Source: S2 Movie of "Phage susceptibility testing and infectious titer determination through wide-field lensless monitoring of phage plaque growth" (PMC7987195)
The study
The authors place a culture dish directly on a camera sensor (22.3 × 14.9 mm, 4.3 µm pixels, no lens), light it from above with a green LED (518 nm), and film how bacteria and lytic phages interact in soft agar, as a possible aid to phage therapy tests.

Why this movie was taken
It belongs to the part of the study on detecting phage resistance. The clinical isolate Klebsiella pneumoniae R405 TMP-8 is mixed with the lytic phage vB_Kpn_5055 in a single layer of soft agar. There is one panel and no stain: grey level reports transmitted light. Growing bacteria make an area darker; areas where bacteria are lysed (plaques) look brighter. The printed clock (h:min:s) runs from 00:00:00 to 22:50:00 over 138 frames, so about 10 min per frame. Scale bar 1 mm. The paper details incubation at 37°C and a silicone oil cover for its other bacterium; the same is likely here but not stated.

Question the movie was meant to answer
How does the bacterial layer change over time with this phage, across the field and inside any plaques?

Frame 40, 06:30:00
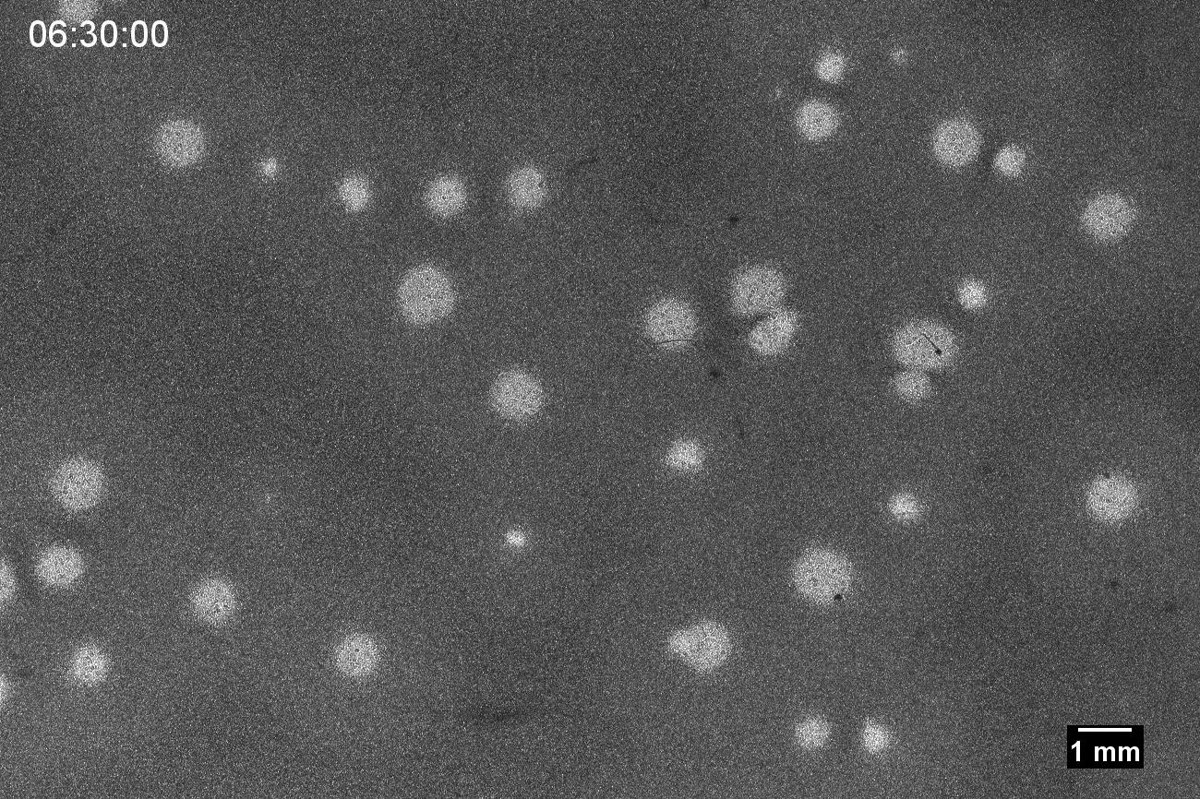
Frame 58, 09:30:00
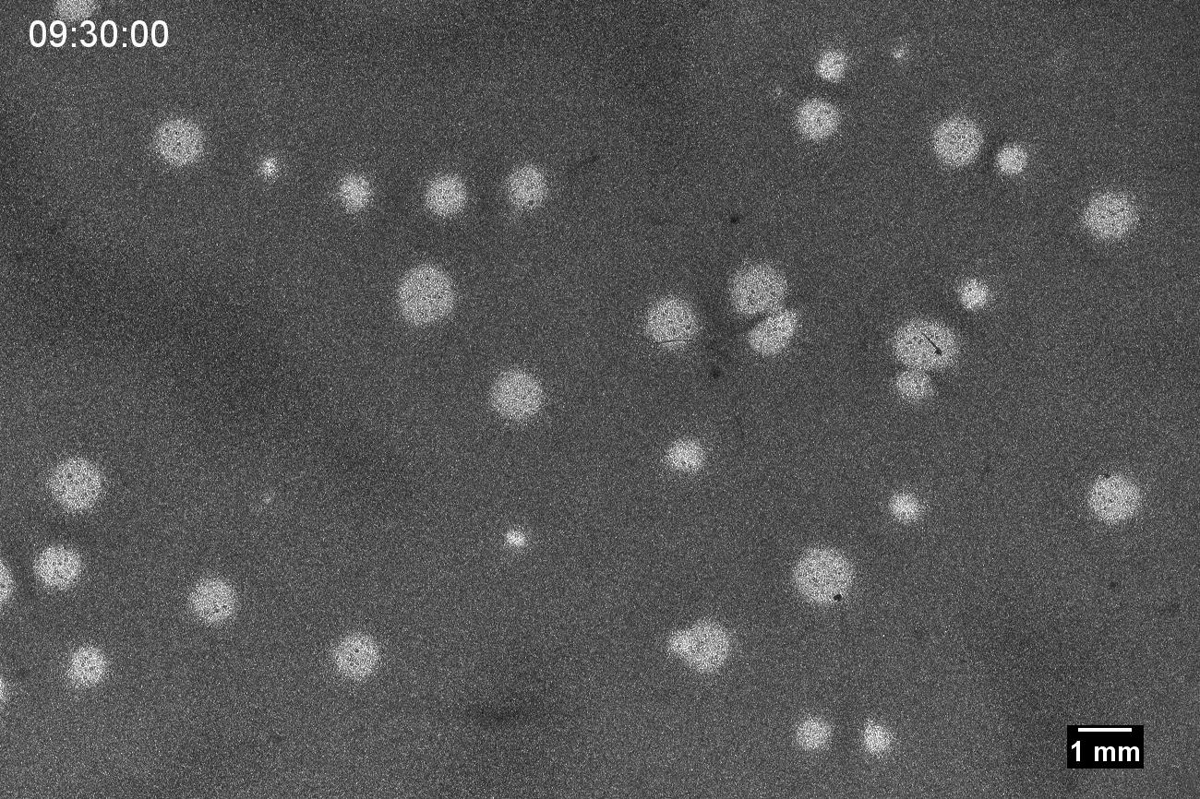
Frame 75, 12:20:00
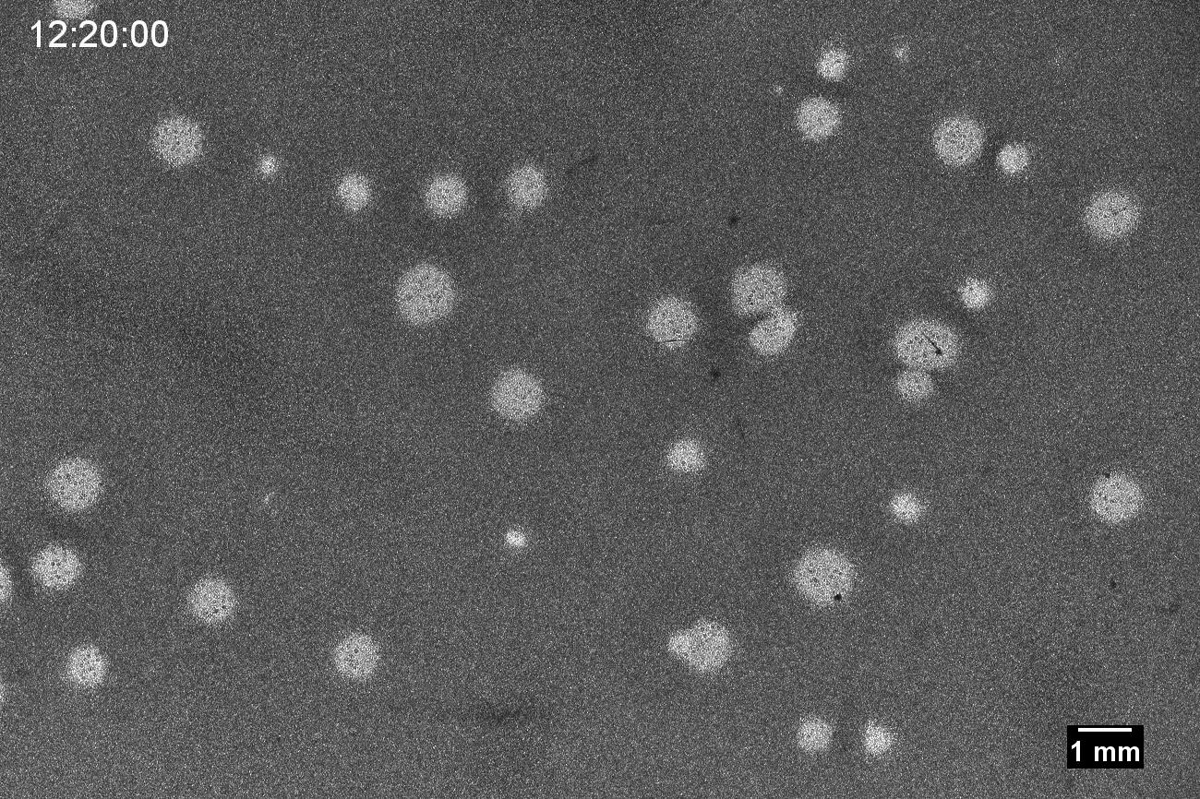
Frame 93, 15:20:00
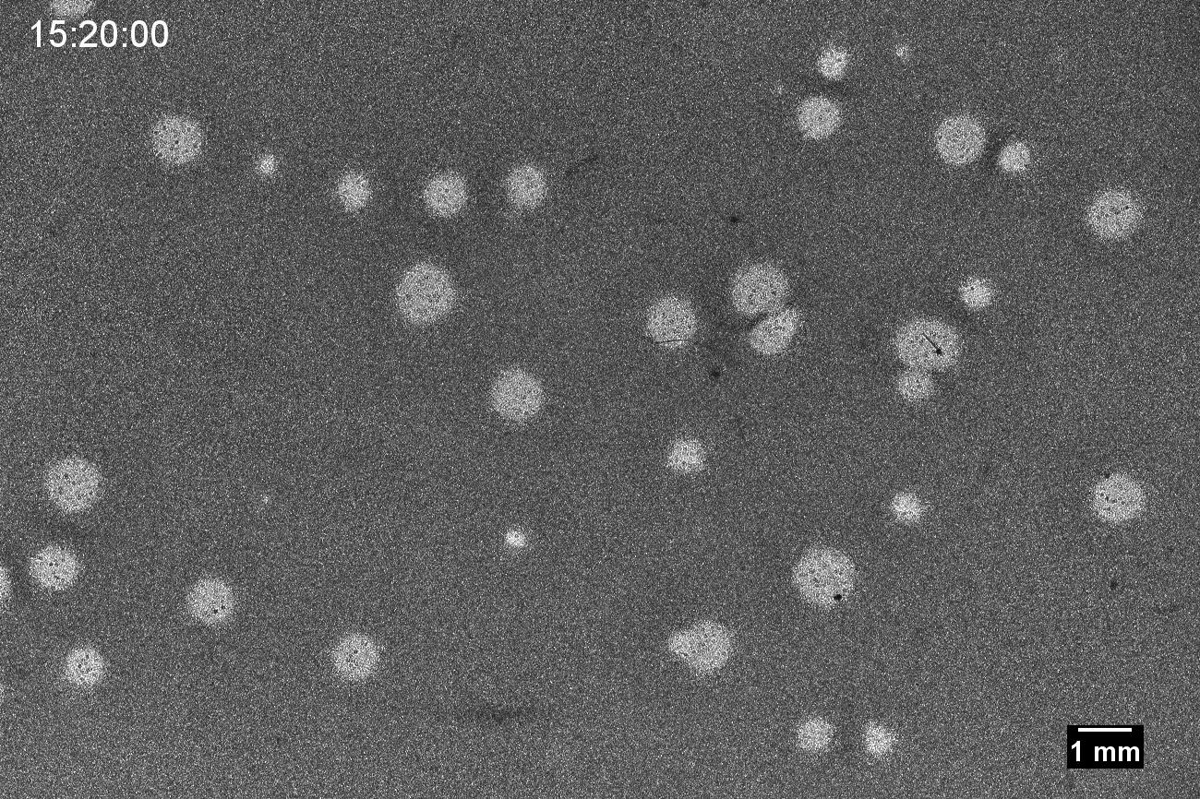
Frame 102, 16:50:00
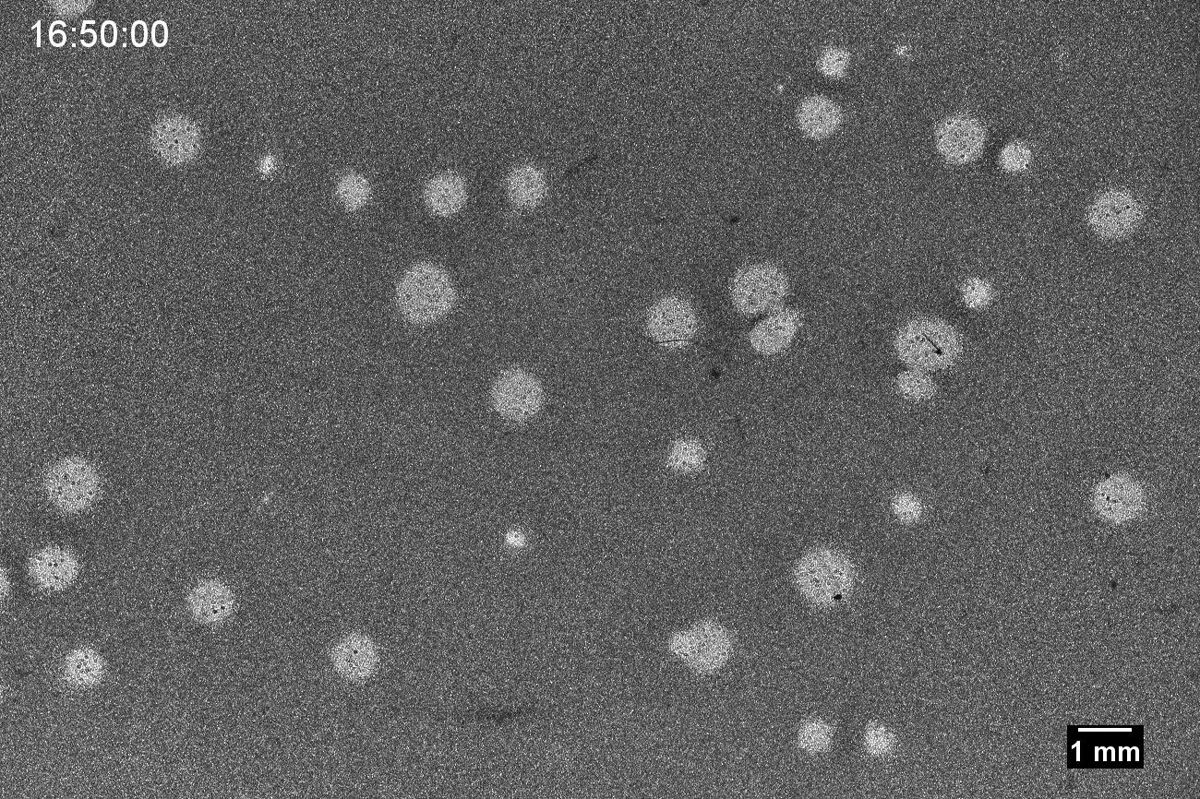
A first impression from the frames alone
Many discrete dark points emerge and grow inside phage-cleared gel without overgrowing any plaque. Seen: interiors are plain at 05:00. Points are marginal at 06:30, recur at the same places by 09:30, then darken and multiply, and they move with the plaques rather than with the fixed specks. Single plaques hold several points. Inference: surviving Klebsiella are forming microcolonies. So many survivors in plaques under 1 mm wide would suggest a common escape route, such as phase-variable or lost capsule, or tolerance, rather than only rare mutants. Small final size despite open space suggests nutrient limitation, a fitness cost or continued phage attack. Gas microbubbles or mineral precipitate in ageing Klebsiella gel are alternatives the notes did not weigh. Equivalent points could also exist unseen in the turbid lawn.

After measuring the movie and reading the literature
Surviving bacteria form tiny colonies inside phage plaques
In holes that a virus clears in a layer of Klebsiella, small dark dots about 0.05 mm wide slowly grow in place, very probably colonies of bacteria that survived the virus, as the source paper itself reports.

When a lytic phage clears a hole in a layer of bacteria, a cell that it cannot kill may found a small colony there. That is very probably what this movie shows, and the authors say so. No dot was cultured or re-challenged, and no phage-free film exists, so survival and resistance are inferred.

The dots are real. By the end, 17 of 25 plaques hold at least one clear dark point, 44 in all; the strongest are about 45-76 um wide. The sharper published picture shows more: roughly 20 dots and rings in a plaque where I count 6.

Noise is a trap. At a lenient threshold dark and bright spots are equal, 149 and 145, and bright spots chosen at the end also seem to rise. Three tests separate the dots from grain. At a strict threshold, plaques away from the centre hold 20 dark and no bright points. Dots chosen at mid-movie kept darkening in 17 of 17 cases, bright spots in 1 of 3; with an earlier choice, 17 of 18 and 2 of 10. And the gel creeps outward: 27 of 27 dots tested stay at the same gel position, only 2 of 27 at the same sensor position, while dust stays still. 'Multiply' is weaker, since steady darkening makes points cross a threshold one after another.

Colonies explain this best. Bubbles or crystals should also form in dense lawn. A typical strong dot placed digitally into lawn would be found 98-99% of the time, yet 24 mm2 of lawn held none at that strength, provided dots shade lawn as they shade plaques. This also speaks against strong dots hidden in the lawn. In the S. aureus movie, 5 weaker dots grow in 19 plaques, although bright grain outnumbers them there.

Mutants, capsule-switchers and sheltered cells cannot be told apart. The phage is a close relative of a Przondovirus; resistance to another one involved capsule genes, and reversible capsule loss is documented in other Klebsiella survivors. Several dots per plaque does not exclude ordinary mutants, and the spread between plaques fits chance (p = 0.14).

The source paper describes these microcolonies, arrows them in Fig 8, gives 60 um, cites this movie and asks for culture tests. What remains new is small and from one dish each: time course, density, lawn comparison, and rare dots in S. aureus. The finding is sound but already published.

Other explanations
1. Sheltered, dormant or late-lysed sensitive cells rather than resistant ones: about 18% as the account of most dots. For: the lawn is granular and its grain moves with the gel. Against: not visible at frames 31-40, then hours of growth beside phage.

2. Gas bubbles or precipitate: about 5%. For: round, dark, bright ring (0.26 at centre, 1.15 at 3 px; rings also in Fig 8), which any small object gives in lensless imaging. Against: none at 0.25 in 23.9 mm2 of lawn, where most metabolism is; slow steady growth. No holographic depth reconstruction was done.

3. Grain or speckle: about 2% for the strong dots, but cannot be excluded for most faint ones (149 vs 145 at 0.13). Bright spots mostly fade or fluctuate after selection; dark ones grow.

4. Dust: about 1%. Sensor-side specks do not move; two plaques with debris were left out of the 44.

5. Phase variation because several survivors share a plaque: not testable. A thick, heavily seeded gel gives very many cells per plaque, so ordinary mutants may suffice.

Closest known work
Nearest: PMC7987195 (source, opened): same movie, same dots, same reading. Left as new: only time course, density, lawn comparison and rare dots in its other movie.

PMC8758719 (passages opened): Przondovirus P24 on K. pneumoniae ST11 KL64; regrowth after about 4 h from resistant mutants with capsule gene changes and smaller colonies. Different strain, no imaging of plaque interiors in passages read.

PMC13228050 (passages opened): survivors of a capsule-dependent Klebsiella phage are mixed, mainly reversible loss of capsule expression; no plaque-interior colonies in passages read.

PMC12505892 (passages opened): capsule heterogeneity in Klebsiella alters phage adsorption.

PMC10394836 (passages opened): frequent resistance to a K2 phage, with fitness cost.

PMC10117723 (abstract only): regrowth of transiently resistant Streptomyces into plaques.

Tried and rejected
- Counting at 0.13: dark equals bright.
- Rising curves of dots picked at the end: bright spots picked the same way rise too, so replaced by mid-movie selection.
- Early prediction at 0.13 from frames 58-67: 87% of 46 dark grew, against 21% of 53 bright; supportive, but each single faint spot is unsafe.
- Onset times as serial emergence: mostly threshold crossing; the two late dots (plaques 3 and 15) sit on curved bright background.
- Clustering in some plaques: p = 0.14.
- Poorer detection in central plaques: injected dots found equally (0.90 and 0.93 at 0.25), but out-of-focus dots could still be missed.
- Inner-plaque preference (median radius 0.59 vs 0.71, p = 0.017): could come from the rim slope.
- First crops and first debris control used wrong coordinates; redone in checks.
- S1 at 0.25: injected dots found only 60% of the time, so zero dots there means little.

